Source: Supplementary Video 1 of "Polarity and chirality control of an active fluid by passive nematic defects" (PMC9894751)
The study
The authors work with purified proteins, not cells. Kinesin motors bound to a fluid supported lipid bilayer propel short microtubules through a layer of passive actin filaments, and the authors ask how the actin layer affects microtubule movement.

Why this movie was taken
It is part of the basic description of the actin layer itself. Short (about 0.8 µm) filaments of rabbit skeletal muscle actin, made with gelsolin and labelled with Alexa Fluor 488 phalloidin (grey, bright = actin), are added at 1 µM with the depletant methylcellulose above the bilayer and imaged at once by TIRF microscopy at room temperature. Single panel, actin only; no microtubule signal is indicated, and whether microtubules are in the chamber is not stated. The printed clock reads minutes:seconds, 00:00 to 09:55, over 120 frames (about 5 s apart). The bar in the frames is labelled 25 µm; the caption says 100 µm, so trust the printed label with caution.

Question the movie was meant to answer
How are the actin filaments arranged on the bilayer, and does this change with time?

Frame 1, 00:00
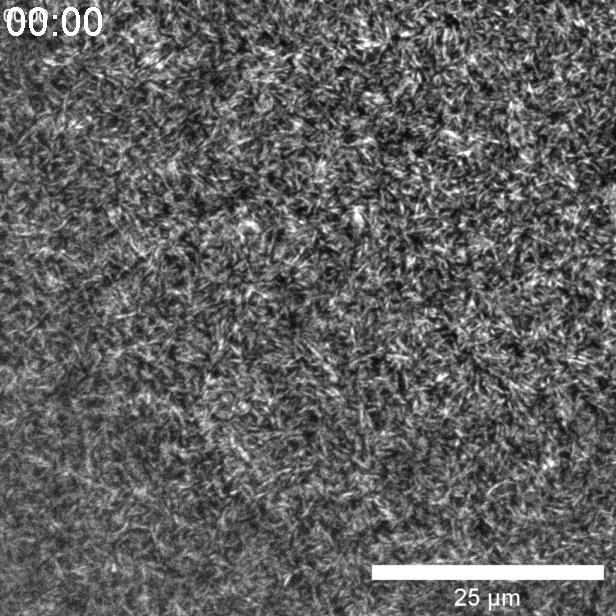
This is a crowded layer of short, rigid actin rods held against a fluid lipid membrane, with no energy source acting on the actin. Gelsolin severs and caps actin, which keeps filaments short, and phalloidin stabilizes them, so growth and treadmilling should be negligible. Methylcellulose coils gain free volume when filaments lie against the bilayer or side by side, and this depletion force presses the rods into a thin sheet without anchoring them. Kinesin walks on microtubules, not actin, so any rearrangement here should come from thermal motion, crowding, depletion and continued arrival of filaments. In other work, such rods align into a nematic liquid crystal once dense enough; the movie tests whether this layer does so.

At the start, filaments already cover the whole field, so deposition was fast or began before the clock. They point in many directions: the close-up shows small clusters of roughly parallel filaments beside others at steep angles, with no shared axis across the field. The layer is therefore dense but close to isotropic, with alignment lost within about 2 µm. The streaks are about 1–2 µm long by the 25 µm bar, plausible for these filaments and supporting that label. Filaments at the lower left look softer but their average signal matches the rest, so focus or illumination is likelier than less actin.

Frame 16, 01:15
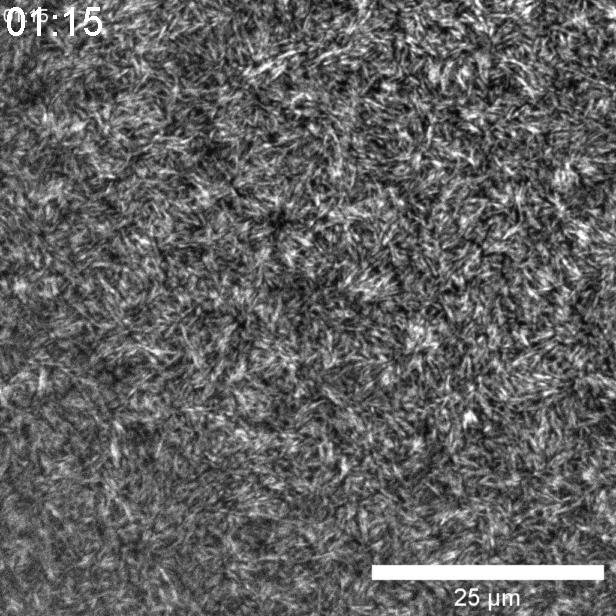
The actin layer is beginning to order locally: neighbouring filaments now share a direction over patches a few micrometres wide, where at the start only small clusters did. The change is gradual, clearer from about 00:40, and by 01:15 some patches fan or curve smoothly into the next. Patches still point in different directions, so the layer has no common axis and is at most an early, patchy nematic.

The filaments remain mobile: most bright clusters cannot be followed from one sampled time to the next, so the layer behaves as a fluid rather than a stuck or crosslinked mesh. Crowded rods gain room to move by lying parallel, and filaments still arriving from solution probably push the density toward that threshold, although the brightness here does not show clear accumulation. The longer-looking streaks are probably filaments overlapping side by side and end to end below optical resolution, since capped, phalloidin-stabilized actin should barely grow; end-to-end annealing is less likely but not excluded.

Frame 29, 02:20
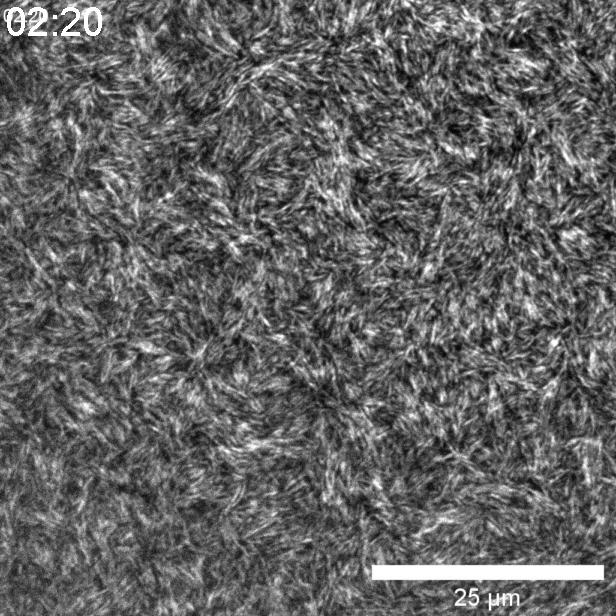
The actin layer is now a recognisable nematic, though still a finely divided one. Filaments share a direction over roughly 5 µm or more by the printed bar, compared with a few micrometres at 01:15, and from about 02:00 neighbouring patches join through smooth bends and splays rather than abrupt changes of angle. Once crowded rods align, misaligned neighbours cost elastic energy, so thermal rotation and sliding probably let patches merge and the texture coarsen. Flow left over from adding the actin could help, but there is no common axis, which argues against one steady flow aligning the field.

Filaments converge or turn sharply around a few small dark spots. Just below the centre of the field they turn by half a turn, in the sense of a +1/2 topological defect, where no single direction fits; others may be only filament-poor gaps. Individual streaks largely change within 5–10 s, so ordering has not frozen the layer, but the local axis already lasts longer than the streaks that make it up. Average actin signal has begun to creep up, by about 3% since the start, which suggests that filaments are still settling and slowly raising the density.

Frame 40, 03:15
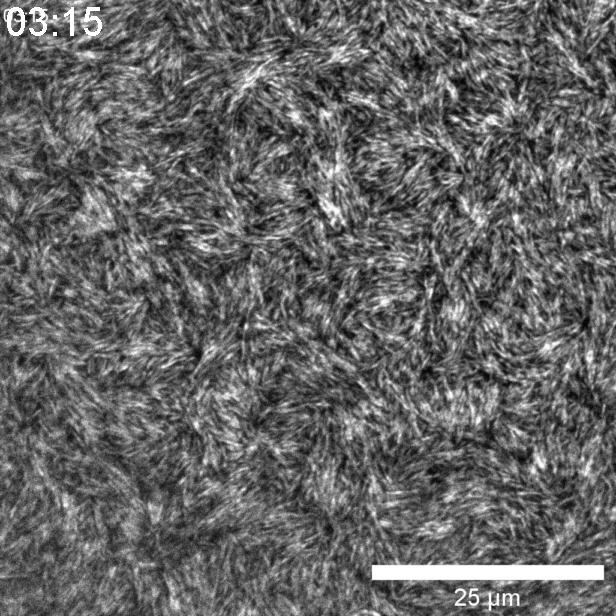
The actin nematic is coarsening slowly: filaments now follow smooth curves over roughly 5–10 µm by the printed bar, with broad arcs below the centre and toward the lower right, but the layer still has no common axis.

Local orientation clearly outlasts the arrangement of individual filaments. An oblique band near the top and a steep band just below it stay recognisable from 02:20 to 03:15, while the fine streaks within them keep changing. Filaments probably slide along their neighbours, whereas turning a whole patch requires many crowded rods to rotate together.

In the upper right, filaments fan around a dark spot at 03:05, near a similar convergence at 02:20 and 02:30, though it is indistinct in between. A mobile topological defect is plausible, but a transient filament-poor gap is not excluded.

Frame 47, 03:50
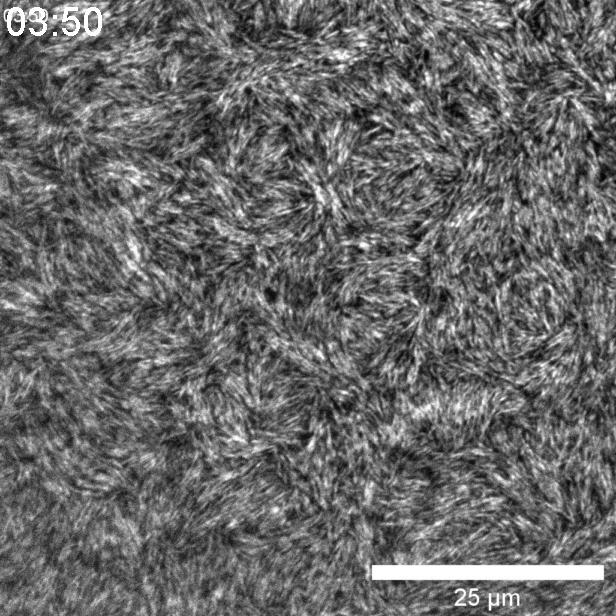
Neighbouring patches of the actin nematic are merging. Right of centre and above it, filaments at 03:15 lay in several small patches at different angles. An oblique strand is visible there by 03:25–03:30, and by 03:50 most filaments around it share its axis over roughly 10–15 µm by the printed bar. Patches probably join this way because aligning with the larger neighbour removes strongly bent regions, which relaxes elastic energy without motors.

Coarsening is uneven. Just left of this domain, a patch of flatter-lying filaments persists throughout and meets it at a narrow wedge-shaped convergence. The steep band beside that patch and the oblique band near the top also survive, so the layer still has no common axis.

A compact dark spot left of centre, distinct at 03:45–03:50, is not new: filaments have been missing from this same place since about 02:40, while the pattern around it changed. That fixity fits a filament-free gap, probably at a bilayer flaw or adsorbed particle, better than a mobile defect. Filaments also curl around a small ring toward the right edge at 03:50, but too briefly to separate a defect from a chance arrangement.

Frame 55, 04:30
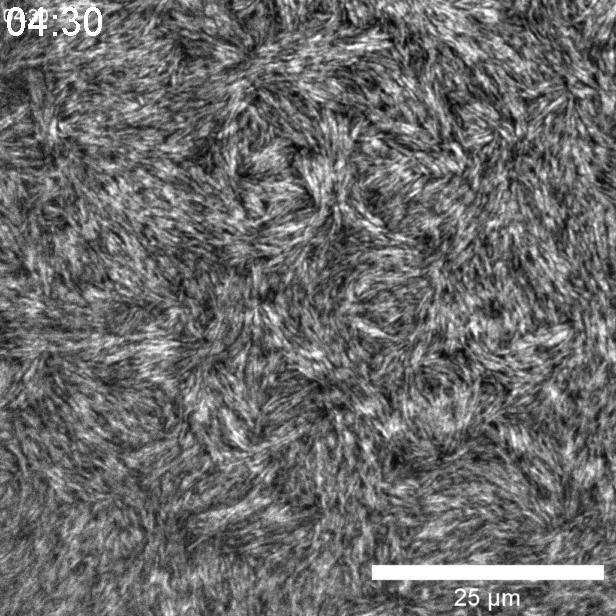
The actin nematic is still reorganising around bent regions rather than settling on one axis, and one of these is a true topological defect. The steep band above the centre persists throughout. Just below it, a dark junction is visible from 04:15, and by 04:30 filaments leave the band in two curved branches, left and right, above a flatter arc. Around this three-way junction filaments turn by half a turn in the negative sense, as a −1/2 defect requires: no single direction fits at its core, so thermal jostling cannot simply smooth it away; it must move or meet an opposite defect.

The oblique domain to the right also persists, as does its wedge-shaped meeting with the flatter patch until about 04:25, after which that boundary is less clear. The small ring near the right edge is gone, so it was probably a chance arrangement. The dark spot left of centre is still in the same place, supporting a fixed gap. Coarsening continues slowly: the distance at which filament axes lose half their correlation has grown from about 2.6 µm at 03:50 to about 3.1 µm.

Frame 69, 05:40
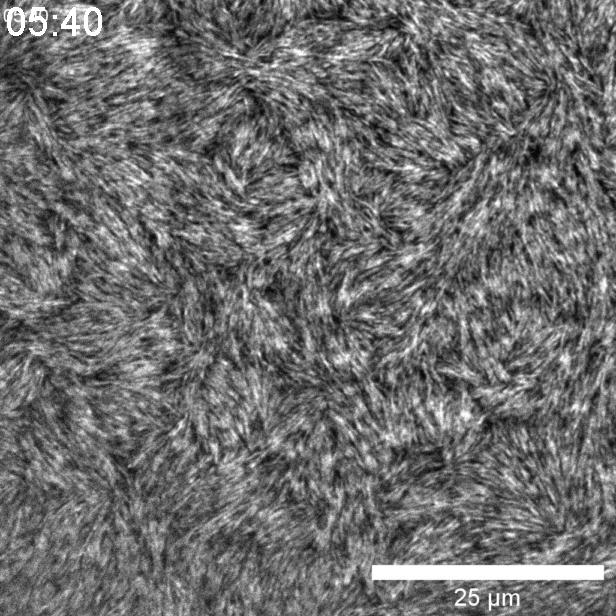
The actin nematic is coarsening most clearly on the right, where one domain is taking over its surroundings. Filaments there now run obliquely, steepening smoothly toward the right edge, over roughly 15–20 µm by the printed bar. The rounded, arc-like patch right of centre at 04:30 gradually opens, and by 05:40 much of it fans into this domain. Crowded filaments probably rotate and slide into line with the larger neighbour, trading tight bends for gentler ones that cost less elastic energy.

The boundary with the flatter patch on its upper left did not dissolve: from 04:55–05:05 it sharpens into an oblique seam and lasts to 05:40, so strain is partly being concentrated there. The steep band above the centre shortens and its three-way junction looks blurred, but filaments still turn by a negative half turn at the same place, so the −1/2 defect survives. At the top, filaments fan out above and below a short flat strip: these are two +1/2 defects roughly 5–7 µm apart, both kept throughout the interval. Fans near the left edge also persist from about 05:15. The layer still has no common axis, and average actin signal is now about 13% above the start, so filaments are probably still being added.

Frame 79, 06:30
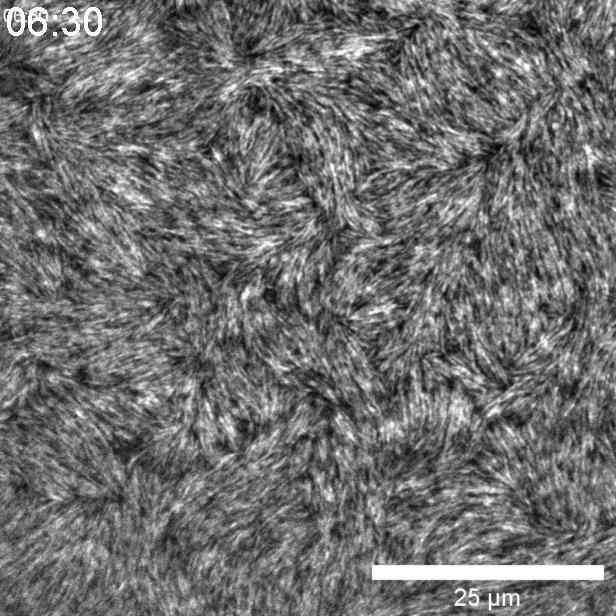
The actin nematic is relaxing one of its strained boundaries. The seam between the large oblique domain and the flatter patch on its upper left is still long at 06:05, with filaments meeting at a sharp angle. A +1/2 and a −1/2 point at its lower end have closed to within about 1 µm and are gone by 06:10. From 06:15 this part gives way to a smooth fan, and by 06:30 the flatter filaments sweep through oblique to steep around a compact dark point, with the remaining seam leading toward the upper right. Opposite defects can cancel because together they need no net turn, and filaments probably rotate and slide to spread the mismatch as gentle splay. Around the fan and seam together filaments still make a net positive half turn, so one +1/2 defect remains, its core not yet confined to the dark point.

The convergences at the top and near the left edge persist, strengthening their case as defects rather than gaps. The steep band above the centre lengthens again, so its earlier shortening was not a steady loss. Elsewhere, modest patches still bend into one another: the ordering remains local, without a common axis.

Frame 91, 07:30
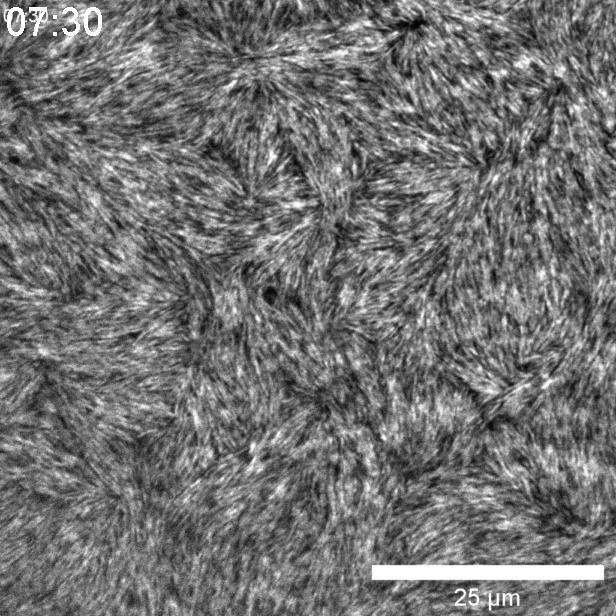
The actin nematic is increasingly confining its mismatch to a few lasting points and narrow boundaries, with smoother alignment between them. The fan right of centre survives the whole minute: flatter filaments keep converging on the same dark point, which shifts by only about 2 µm while the streaks around it keep changing. From about 06:55 filaments turn by a positive half turn on circles 2–5 µm around this point, so it is a +1/2 defect with a compact core. The seam leading from it toward the upper right also remains, so its relaxation has stalled. Below, the large domain is now mostly steep and gathers into a cup-shaped convergence at its lower end, which holds several closely spaced defects of both signs.

Alignment is not improving everywhere. Filaments flank the steep band above the centre at sharp angles by 07:30, and a boundary between flat and steep filaments becomes clearer left of centre from 07:10.

Near that boundary, the small round dark spot seen since the third minute stays in place while its surroundings rearrange, without a clear fan around it. A second such spot opens near the left edge at about 07:15. Both are probably filament-free gaps, perhaps at bilayer flaws, rather than defects.

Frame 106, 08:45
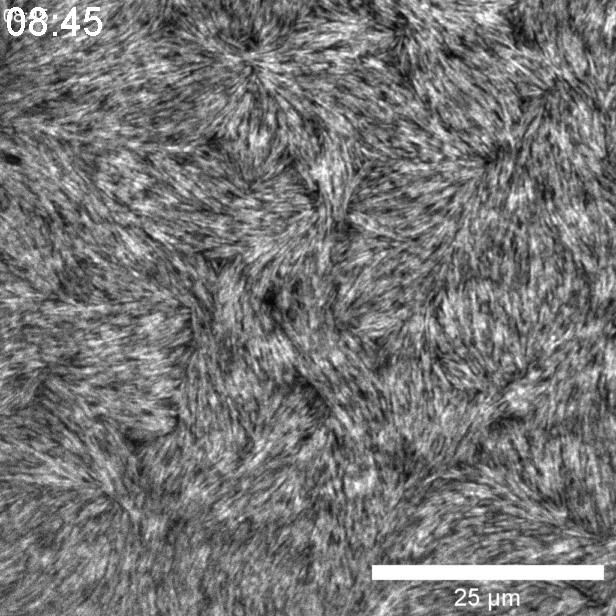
The actin nematic keeps its main pattern while it loses opposite defects in pairs. Left of centre, two fans and the oppositely wound point between them combine into a single +1/2 fan at about 07:45. At the left edge, a +1/2 fan and a −1/2 point close from about 3 µm at 07:30 to 2 µm at 08:20 and can no longer be told apart by 08:30; their cancellation or near-merger is the likeliest reason the convergence fades.

The steep band above the centre remains, but by 08:20–08:45 it is a narrow waist with flatter filaments fanning outward from both sides. Each fan converges on a +1/2 defect, the two about 4 µm apart across the waist, and a −1/2 defect sits just below. Orientation therefore changes by nearly a right angle across a few micrometres, and removing the strip requires these defects to move or cancel, which crowded rods do slowly.

The fan right of centre still converges on nearly the same point, and the convergence at the top becomes more distinct as its two +1/2 defects draw to about 4 µm apart. Across the layer, splay now exceeds bend more than twofold, suggesting that splay costs less here, although the elastic constants are not measured.

Elsewhere, strain eases: the seam toward the upper right is less sharp by 08:45, and the cup-shaped convergence loosens. The round dark spot stays put, supporting a local gap.

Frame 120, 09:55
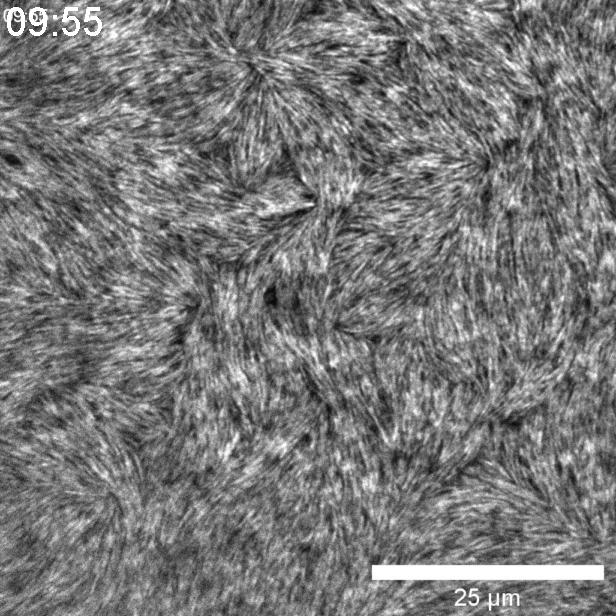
The actin nematic ends the movie ordered over roughly 10–20 µm by the printed bar, still without a common axis and still coarsening. Half-charge defects fall from about 25 at 08:45 to about 18, equally positive and negative, as expected if opposites cancel.

The waist above the centre shows this: the +1/2 point on its right side and the −1/2 point below close from almost 3 µm apart at 08:40 to contact at 09:40, then vanish. The right-hand fan softens as the steep strip becomes shorter and more oblique, while the left-hand fan remains. The cup-shaped convergence likewise gives way to smoother alignment as its opposite pairs disappear between about 09:00 and 09:40, leaving one −1/2 point.

The +1/2 fan right of centre holds its core within about 1 µm: filaments turn from oblique above, through flat, to steep below and on the right. The seam leading from it blurs by 09:10 but returns at 09:20–09:45, so its easing was only temporary. Left of centre, the single +1/2 fan also persists and becomes more sharply focused from about 09:30.

Average actin signal is now about 25% above the start, while the fixed gap left of centre has not brightened, so filaments have probably kept settling into the layer. Since motors should not drive actin, thermal sliding and rotation under crowding, depletion and rising density probably suffice for this coarsening, although residual flow is not excluded.

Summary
Short, capped actin rods are pressed onto a fluid bilayer by methylcellulose depletion but remain free to slide and rotate. Crowded rods gain room to move by lying parallel, so the layer orders without motors acting on the actin. At 00:00 filaments already cover the field but point in many directions. From about 00:40 to 01:15 neighbours begin to align over a few micrometres, and by 02:20 the layer is a finely divided nematic. Patches then bend into one another and merge: one oblique domain spans 10–15 µm at 03:50 and 15–20 µm at 05:40. Mismatch gathers at half-charge defects, which fall from about 70 at 02:20 to 31 at 07:30 and 18 at 09:55, with opposite signs drawing together and vanishing. The distance at which axes lose half their correlation grows from 1.3 to 5.2 µm and is still rising. Local orientation outlasts individual streaks, so the layer stays fluid. Actin signal rises by about 25%, so continued settling probably helps thermal motion, crowding and depletion; residual flow is not excluded.

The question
The actin filaments begin as a dense, nearly isotropic layer and become a nematic: neighbours share an axis that curves smoothly across the field and breaks down at +1/2 and −1/2 defects, in nearly equal numbers. So the arrangement does change with time, and the movie answers the question clearly. Comparing 00:00, 03:15 and 09:55 shows it best; 07:30 and 09:55 show the defects. The answer is partial on mechanism and end state: the rising signal is not calibrated to filament density, ordering and density change together, and the layer is still coarsening at the end. Early defect counts are approximate because the axis is poorly defined. Lengths depend on the printed 25 µm label, which fits filament size better than 100 µm.

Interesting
1. Filaments fan almost all the way round a point near the top at 09:55. This is two +1/2 defects with a short flat strip between them, about 7 µm apart at 05:40 and under 4 µm at 09:55. Like-signed defects should repel, so their approach is unexpected; cheap splay, neighbouring −1/2 defects or pinning could hold them. Splay exceeds bend more than twofold late in the movie, which fits cheap splay. Confidence in the pair is good, in the cause low; varying filament length, and thus elasticity, would test it.

2. Two dark spots hold their places while surrounding filaments rearrange: one left of centre from about 02:40, one near the left edge that opens only at about 07:15. They stay dark as the rest brightens. They are probably bilayer flaws or adsorbed particles excluding actin; their late appearance might mean new damage, or that filaments drifting over a gap hid it while the layer was sparser. I am moderately sure. A labelled lipid channel with photobleaching would tell.

3. Streaks look longer at 09:55 than at 00:00, but most of the change is over by about 04:30, alongside the early rise in alignment. Overlap of aligned filaments and slower motion blurring less are likelier than steady end-to-end annealing; confidence is low to moderate. Sparse two-colour labelling would reveal single-filament length and mobility, and mixed-colour filaments would indicate annealing.

